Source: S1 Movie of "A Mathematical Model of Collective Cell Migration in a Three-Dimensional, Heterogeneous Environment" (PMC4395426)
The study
The authors build a force-based computer model of a group of motile cells, the border cells, in the Drosophila egg chamber, and compare it with live imaging. The border cells surround two non-motile polar cells, and the egg chamber also contains large nurse cells and the oocyte, enclosed by a follicular epithelium.

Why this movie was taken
It is a live-imaging reference for the model, with nuclei labelled so that the nurse cells can be followed as well as the border cells. A dissected wild-type egg chamber is filmed in culture. Green is Slbo-lifeAct-GFP, an actin label marking the border cells (top left in the first frame). Blue is Hoechst DNA dye, marking all nuclei, including the large polyploid nurse cell nuclei. The oocyte, towards the bottom right, autofluoresces. Single panel; the printed clock runs from 0 to about 3 h 33 min over 72 frames, about 3 min apart (the methods state 5 min). Scale bar 20 µm.

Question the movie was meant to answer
How do the border cells and the surrounding nurse cells behave over time in a living egg chamber?

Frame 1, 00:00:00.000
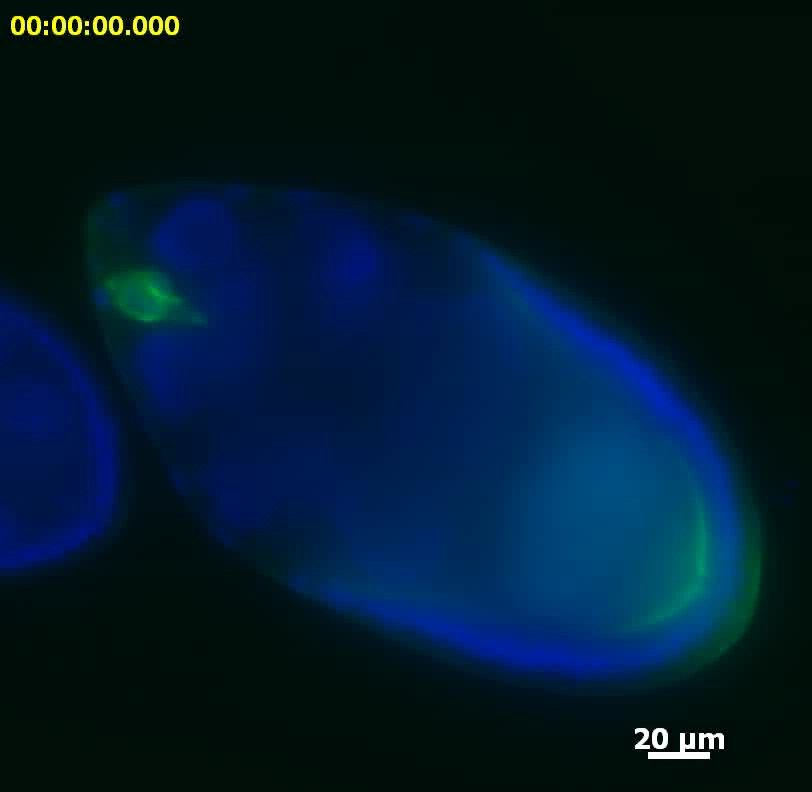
The border cell cluster is at the start of its journey, still close to the anterior tip of what looks like a stage 9 egg chamber. It has pushed a tapering, lifeAct-rich protrusion roughly 10 µm long between the nurse cells toward the oocyte, so the group already has a front. Actin outlines a rounded cluster with a darker interior, where the two non-motile polar cells probably sit, carried by the motile cells around them.

From other work, border cells leave the anterior epithelium and follow oocyte-derived ligands through the receptors PVR and EGFR. Rac-driven actin extends the leading protrusion, E-cadherin grips nurse cell membranes, and myosin helps retract the rear. The cells later help form the micropyle, the sperm entry point.

The nurse cells are the terrain: their large polyploid nuclei flank the cluster, leaving only narrow junctions to squeeze through. Follicle cell nuclei form a dense band around the posterior, where the oocyte autofluoresces, and are sparse over the anterior nurse cells. Posterior follicle cells also carry lifeAct, strongest on their apical side facing the oocyte, as expected since slbo is active there too.

The movie can test whether nurse cells stay passive obstacles or shift as the cluster passes.

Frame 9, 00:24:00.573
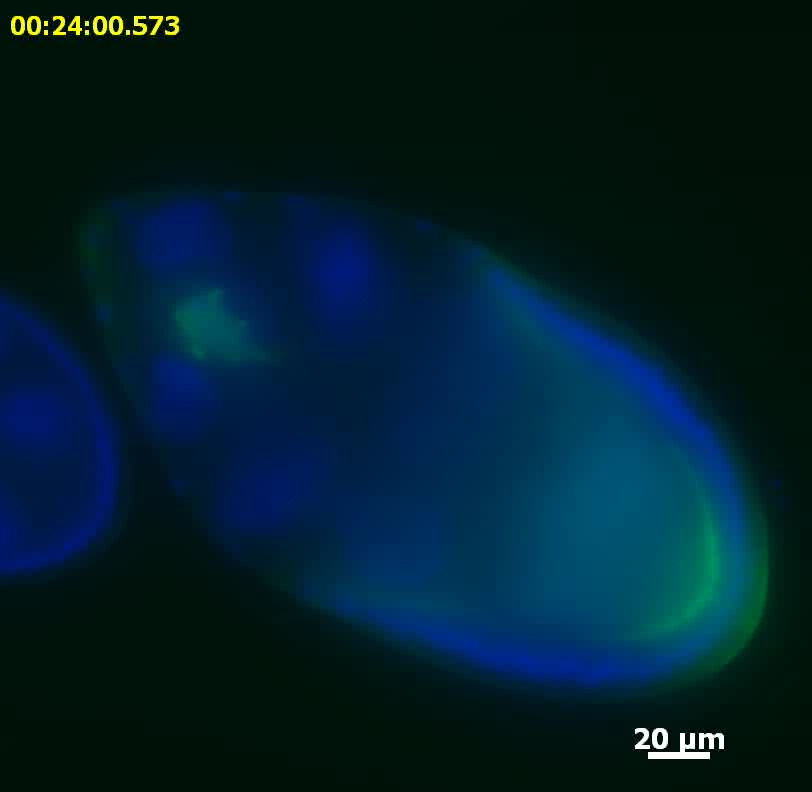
The border cells have broken away from the anterior epithelium and are moving as a group between the nurse cells. The cluster advances about 23 µm in 24 minutes, roughly 1 µm/min, slowly for the first 9 minutes and faster afterwards. Its rear now sits well clear of the anterior edge, where a small, probably follicle cell, nucleus stays behind. A slow start fits remaining rear attachments being released, probably by myosin contraction, though the adhesion is not seen.

The leading protrusion persists toward the oocyte throughout, so the front stays polarised. The cluster becomes more angular, with short side points, suggesting that other cells probe or wedge into neighbouring junctions. LifeAct looks more diffuse, but the cluster may have left focus, so this need not mean less cortical actin.

The two anterior nurse cell nuclei flanking the path shift in different directions, the upper one several micrometres anteriorly as the cluster passes. This hints that nurse cells yield, but whole-chamber movement and focus could contribute.

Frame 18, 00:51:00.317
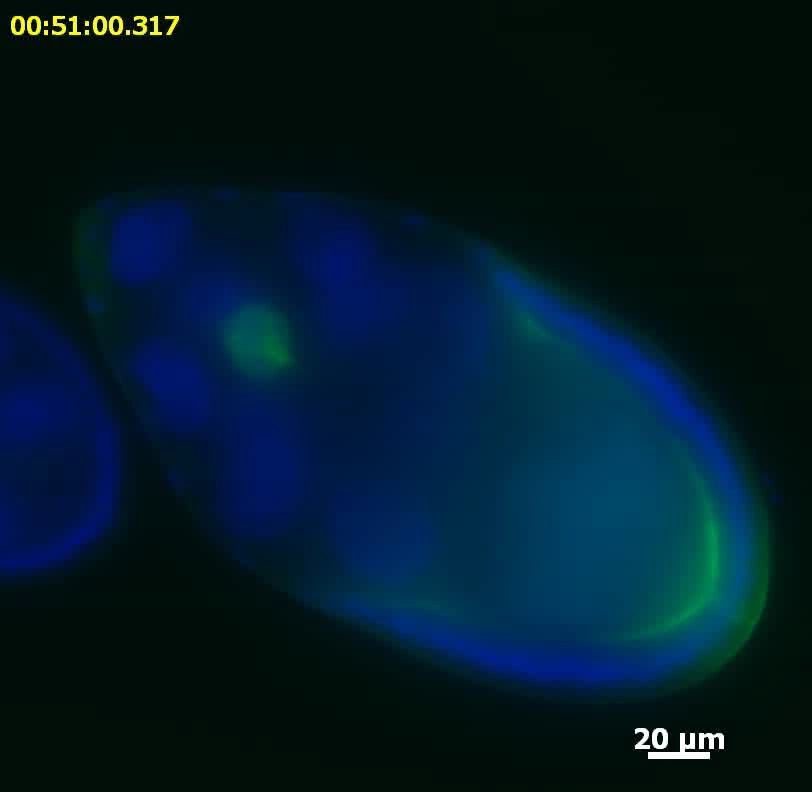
The border cells surge, then stall and reorganise. The cluster covers about 12 µm in the first 12 minutes, again near 1 µm/min, but only about 3 µm in the next 15, though movement in depth would be missed. As the long leading protrusion shortens, the group becomes compact and rounded. Around 42 minutes a short point faces rearward instead. By 51 minutes a new, stubby lifeAct-rich tip points toward the oocyte.

The advance seems to fade as the front cell loses its grip, and the new tip may mean the cells are choosing a leader again. In other work, clusters also switch from running to rotating, which gives little forward speed (PMC5382290), but single cells cannot be followed here. Cortical lifeAct sharpens between about 30 and 42 minutes and blurs again by 48, so its diffuseness probably follows focus.

The upper anterior nurse cell nucleus shifts roughly 10 µm anteriorly, much more than the chamber edge, and the lower one moves less. Since this continues while the border cells stall, pushing by the cluster is unlikely to explain it all; nurse cell contents probably rearrange too.

Follicle cells at the front of the band over the oocyte now build a lifeAct-rich spot on their apical side. In other work slbo-driven expression includes centripetal follicle cells (PMC7589894), so these are probably their precursors.

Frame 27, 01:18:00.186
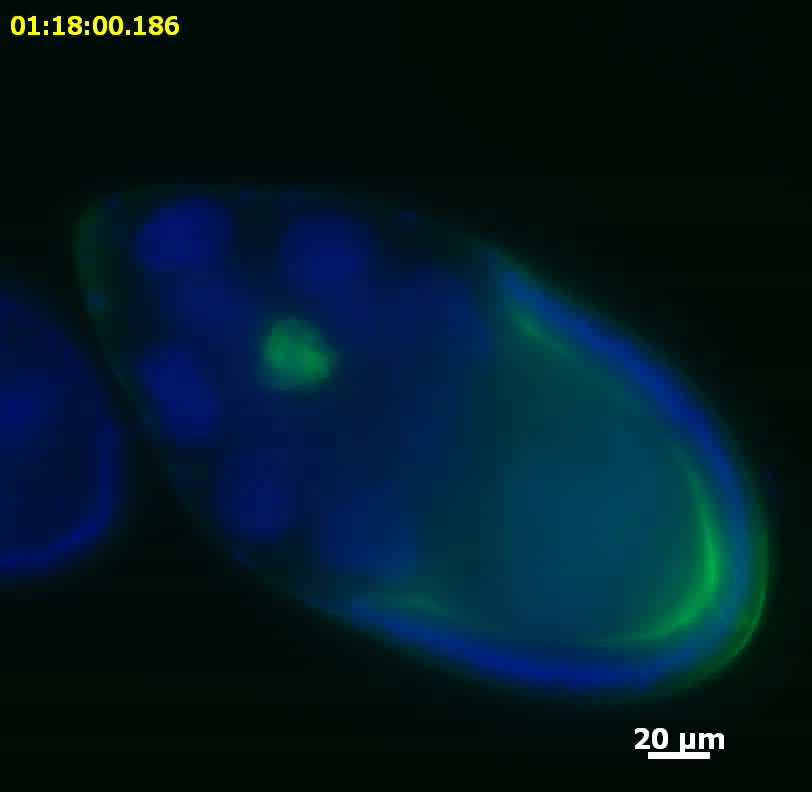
The border cells turn the new tip into a working front and resume travel, but more slowly: the cluster moves about 13 µm toward the oocyte in 27 minutes, roughly half its earlier speed. It first holds still while the stubby tip lengthens into a thin, lifeAct-rich protrusion. The body then follows in steps, and by 78 minutes the protrusion has shortened into a blunt front. Extension before advance fits a grip-and-pull cycle, probably Rac-driven protrusion followed by actomyosin contraction, though shortening could also mean a lost grip.

Around 60 minutes a short rearward point coexists with the front, so the group's polarity is not yet exclusive. LifeAct then resolves cortical outlines, but a focus shift also changes the nurse cell nuclei, so cell rearrangement is not established.

The upper anterior nurse cell nucleus reverses, moving about 10 µm posteriorly, mostly late, while the chamber edge stays put. The lower one shifts less, in the same direction. Nurse cell contents may be filling in behind the cluster, but the reversal shows that nuclei also wander, which weakens the earlier hint of displacement by passing border cells.

The oocyte also comes closer: the blurred front of its autofluorescence moves about 5-9 µm toward the border cells, probably by yolk-driven growth, although a focus shift could contribute.

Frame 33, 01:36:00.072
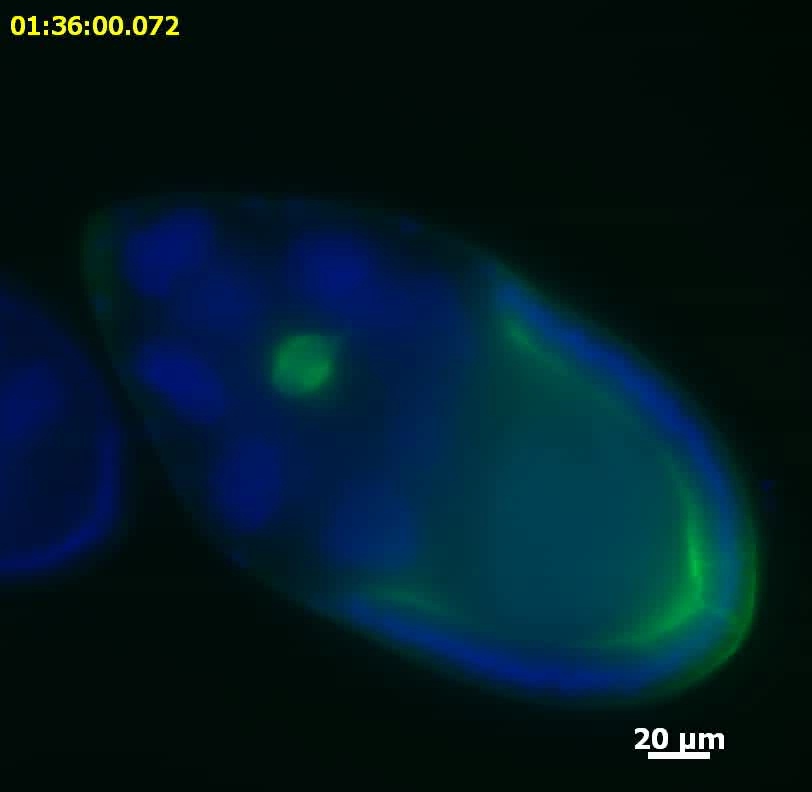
The border cells stall again and lose their clear front. The cluster shifts only about 4 µm in 18 minutes, and the anterior chamber edge moves about 2 µm the same way, so little true migration remains. The blunt oocyte-facing front shrinks. From about 84 minutes a fine lifeAct-positive point reaches sideways toward the upper nurse cells, while the body rounds up with a brighter rim. Probably no cell holds a productive grip on the nurse cells, so cortical tension and cell-cell adhesion round up the group while one cell probes a side junction. Movement in depth or tumbling remains possible.

The nurse cell nuclei keep shifting while the border cells are stalled: upper and lower ones both move in toward the chamber's midline, so simple drift cannot explain it. The chamber outline also shortens by about 5 µm and narrows by about 4 µm, and the posterior follicle cells' apical lifeAct band moves inward and becomes more angular. Slight deformation or rolling of the chamber in culture could do this, so these nuclear shifts need not reflect border cell pushing.

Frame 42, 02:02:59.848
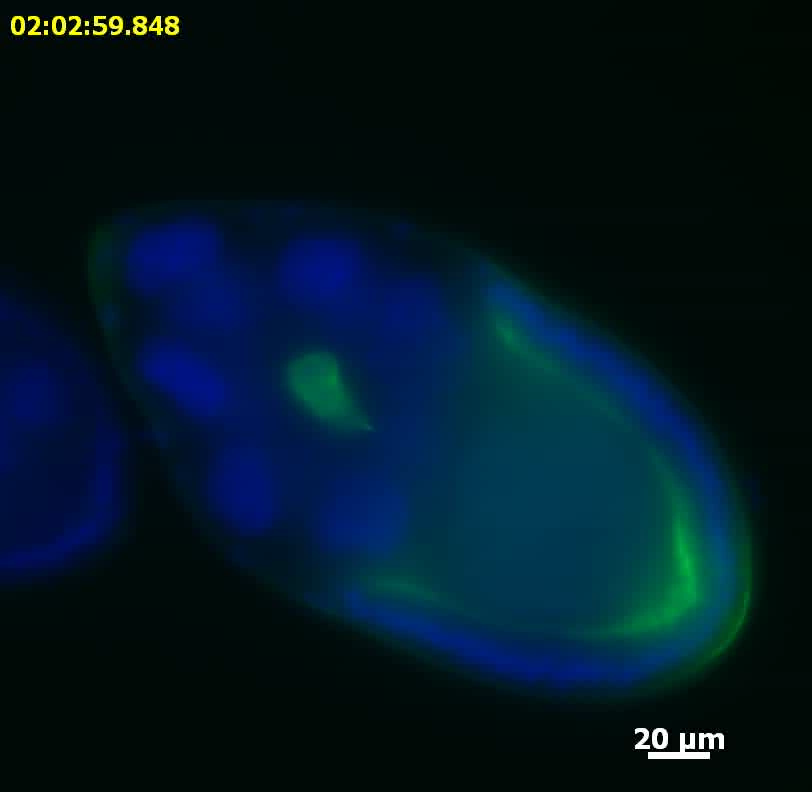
The border cells choose a front again and regain traction. The sideways point seen during the stall disappears by 102 minutes, while a thin lifeAct-positive protrusion, first visible at 99 minutes, reaches between the lower nurse cells and the oocyte. Over the next 12 minutes it broadens at its base, and the rounded body becomes a wedge drawn out behind it. By 123 minutes the protrusion ends in a fine tip aimed more directly at the oocyte. A short rearward point appears near 114 minutes but does not last.

The body advances only about 8 µm in 27 minutes, while the group stretches from roughly 20 to 35 µm. Leading actin probably extends and grips faster than the rear can be pulled through the junction. The return of a protrusion before body movement strengthens the grip-and-pull reading.

Anterior nurse cell nuclei edge posteriorly, while those nearer the oocyte shift anteriorly as the chamber shortens by another few micrometres. This pattern fits gentle whole-chamber deformation better than pushing by the border cells, although the two upper nuclei nearer the oocyte move about 4-5 µm.

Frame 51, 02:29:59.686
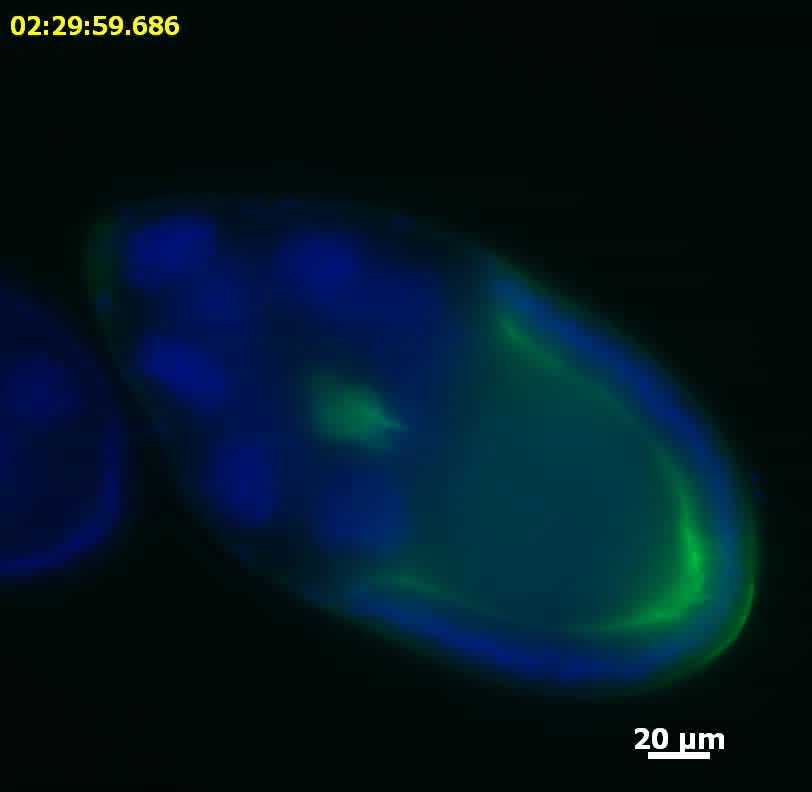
The border cells complete another reach-and-pull cycle, and this time the rear keeps pace. The body advances about 13 µm in 27 minutes, roughly 0.5 µm/min, mostly between about 132 and 144 minutes, while the group stays about 35 µm long. The leading protrusion first swings away from the lower nurse cells to point more directly at the oocyte. The wedge-shaped body then rounds up behind it. At 138 minutes a lifeAct-rich arc sits at the protrusion's base, perhaps the cortex where the lead cell meets its neighbours or the neck of a tight junction. The body then closes up on a broader, shorter protrusion. By 150 minutes a fine tip extends again beside a shorter point, as if the next grip is being tested. The redirection may reflect steering by oocyte ligands or simply an open nurse cell junction.

Most nearby nurse cell nuclei shift 3 µm or less during this advance, so passage need not displace them visibly. The diffuse lifeAct in the body is probably partly loss of focus.

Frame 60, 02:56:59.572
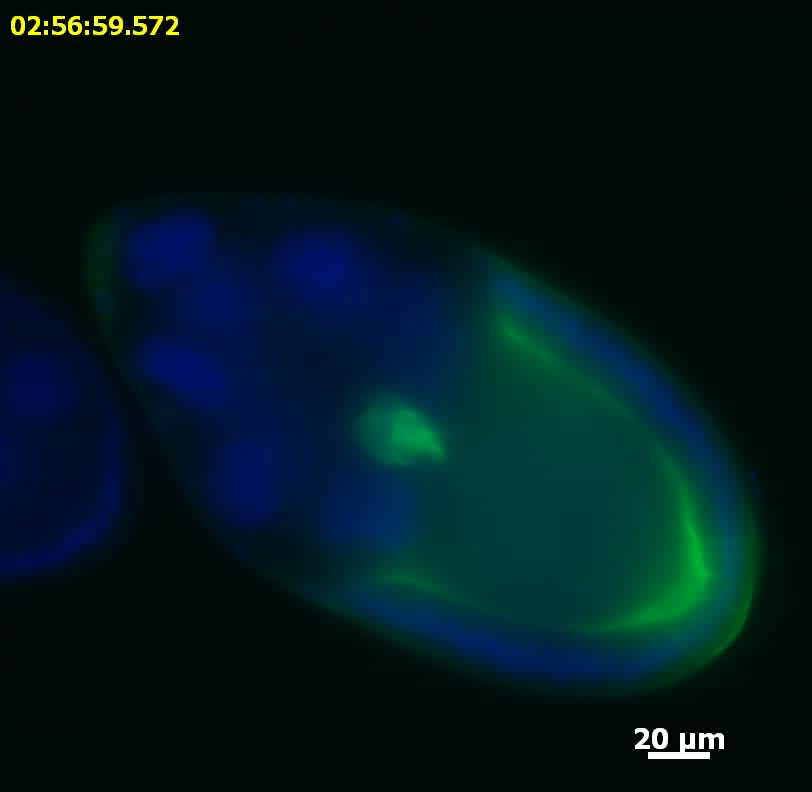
The border cells make their steadiest run toward the oocyte since the early surge, and their front now appears to meet the nurse cell-oocyte border. The cluster advances about 17 µm in 27 minutes, with no stall. The rear covers about 6 µm in the first 12 minutes, then moves at roughly 0.8 µm/min, nearly twice as fast. The leading protrusion stays toward the oocyte as its fine point thickens into a small knob, briefly splits and bends, then merges into a broad wedge. LifeAct brightens in the front half as the body catches up, probably through sharper focus plus some actin build-up where the lead cell pulls. Stable polarity could reflect stronger oocyte ligand close to its source, though the ligands are not seen. The tip crosses the edge of the oocyte's autofluorescence around 162 minutes, but that edge is too blurred to confirm contact.

The nurse cell nucleus beside the path shifts only about 3 µm posteriorly and the others barely move, so the cluster again passes without clear nuclear displacement. Hoechst dims within a few minutes in this chamber and its neighbour alike, so this is an illumination change rather than DNA loss or bleaching.

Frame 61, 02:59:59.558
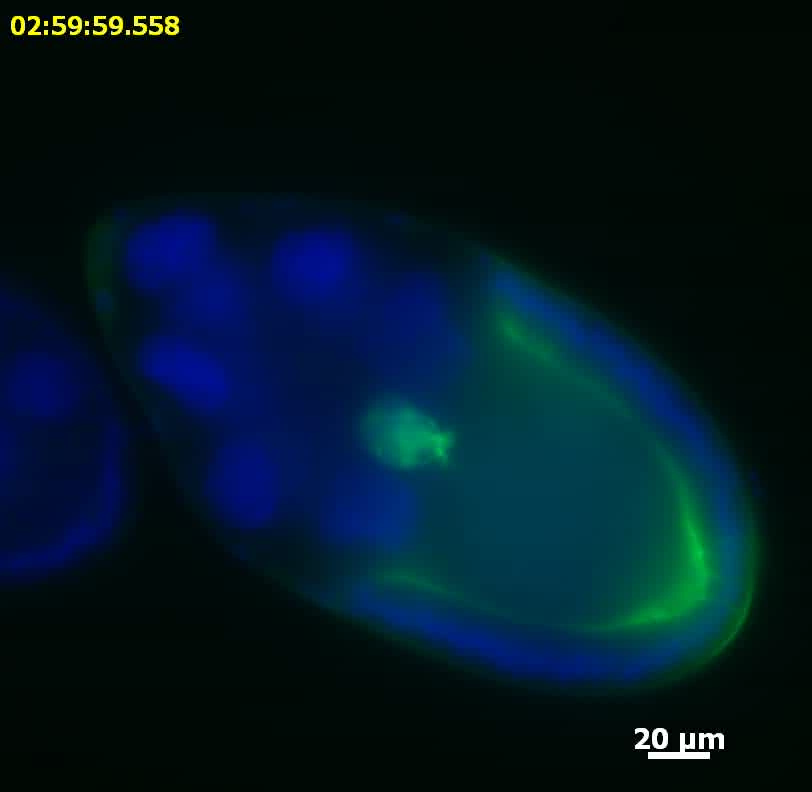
The border cells keep their pace and reshape their front where it appears to reach the oocyte. The rear moves about 2 µm in 3 minutes, close to the pace of the preceding run, and the tip gains roughly as much, so the group travels as a unit rather than stretching. The broad wedge gives way to a narrow neck ending in a small lifeAct-rich knob with two short points splayed sideways along the oocyte face. The lead cell has probably met the oocyte surface and is spreading branched, Rac-driven actin along it instead of pushing straight ahead. It could also be probing a junction where nurse cells meet the oocyte, and sharper focus may reveal some of this detail.

Nurse cell nuclei stay essentially in place, so this step again needs no visible displacement. Their Hoechst signal brightens across the chamber and its neighbour in one step, another illumination change rather than a change in the nuclei.

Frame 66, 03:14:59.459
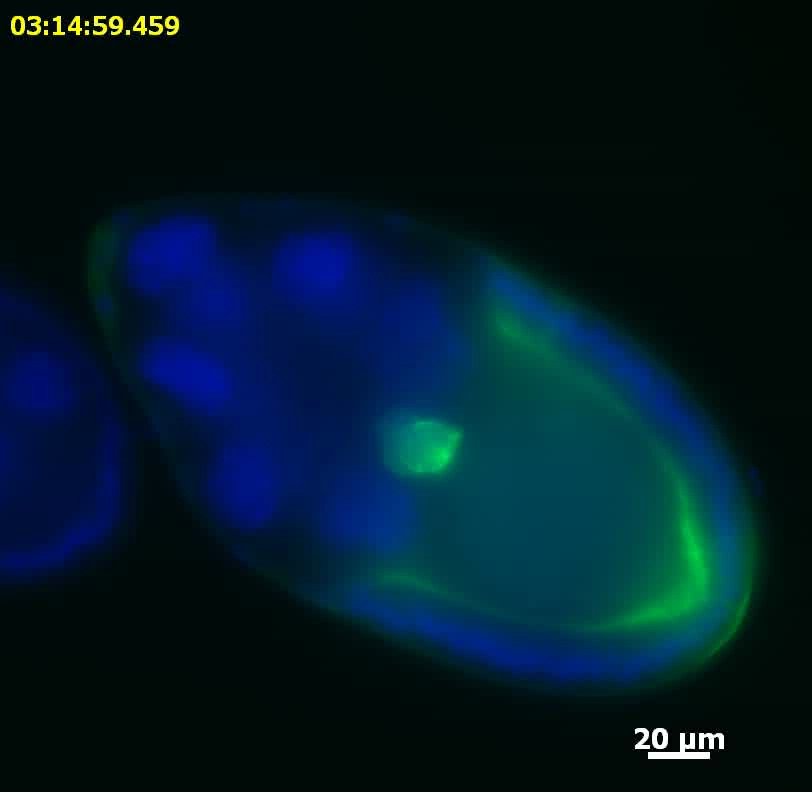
The border cells appear to be docking at the oocyte: the front has nearly stopped while the rear keeps closing up behind it. Over 15 minutes the rear advances about 6 µm, slower than the previous run, but the tip gains only 2-3 µm, so the group compacts from about 30 to 26 µm. The narrow neck and splayed knob are absorbed within about 9 minutes into a broad, blunt face, and by 195 minutes a single short point remains at one corner.

LifeAct becomes concentrated in this oocyte-facing part while the rear stays diffuse. The lead cells have probably stopped finding room ahead and are building actin against the oocyte, with contraction drawing followers in. The broadening supports the earlier reading of spreading along the oocyte, though sharper focus could add to the brightness. The corner point may be probing sideways along the nurse cell-oocyte border.

Nurse cell nuclei move by about 1 µm, little more than the chamber edge, so final closure leaves them essentially undisturbed.

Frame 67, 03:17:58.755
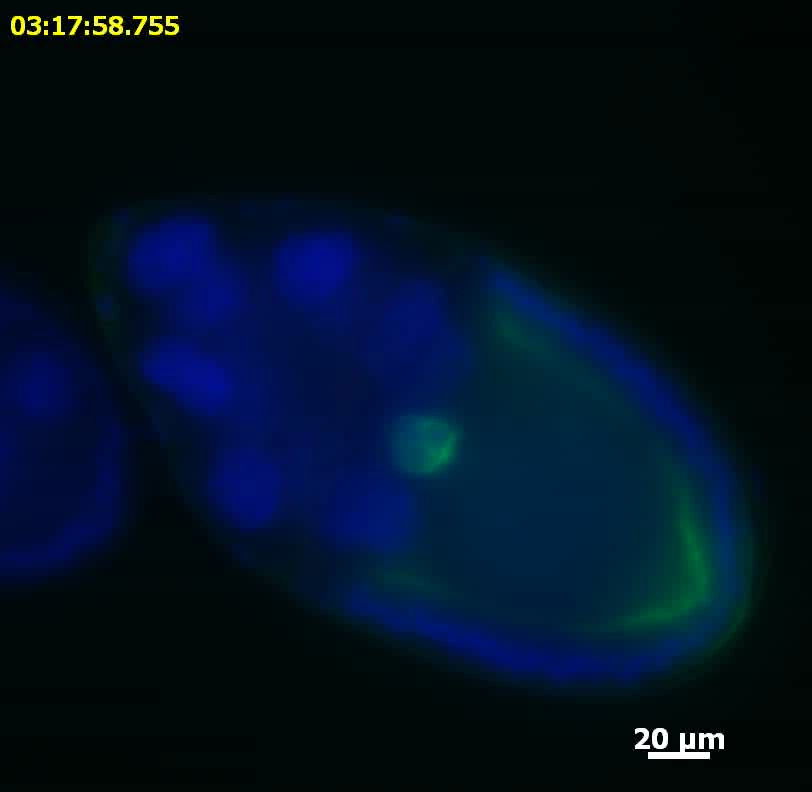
The border cells hold their position against the oocyte and round off: the front does not advance in these 3 minutes, and the corner point retracts into a smooth, convex face. The side probe along the nurse cell-oocyte border was therefore brief, which fits cells that have run out of room ahead and whose cortical tension now probably smooths the cluster. The rear may close up by another 2 µm or so, but its faint edge makes this uncertain.

LifeAct dims in the border cells and posterior follicle cells together with the oocyte's autofluorescence, so this is an illumination or exposure change, not actin loss. Within the dimmer cluster, lifeAct still favours a curved rim facing the oocyte, around a darker interior that is probably the body of a front cell. That persistence supports real cortical actin enrichment at the docking face.

Nurse cell nuclei stay in place, consistent with a cluster that is no longer travelling.

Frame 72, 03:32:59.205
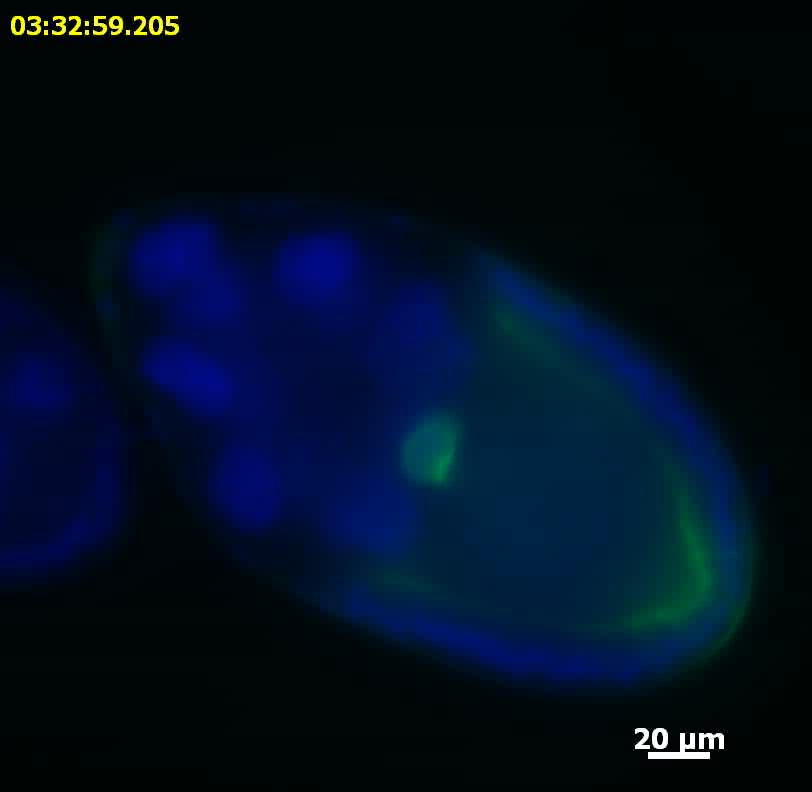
The border cells finish docking by flattening against the oocyte. Over 15 minutes the front gains almost nothing while the rear closes up by about 4 µm, so the group shortens from roughly 23 to 19 µm along its path and widens across it. From about 207 minutes the convex face straightens and the corners extend along the nurse cell-oocyte border, leaving a D-shaped cluster. The rounding seen earlier was therefore a brief step before spreading, not the resting shape.

LifeAct gathers along part of this straight face, probably cortical actin at oocyte contacts, where adhesion favours a broad interface while followers pull in. Rotation or focus could contribute. In other work the cluster next moves dorsally toward the oocyte nucleus; no such move is evident here.

The nurse cell nuclei stay nearly still. Across the movie, border cells travel by repeated reach, pull and stall, roughly 100 µm at about 0.5 µm/min on average, while nuclear shifts do not track their passage consistently.

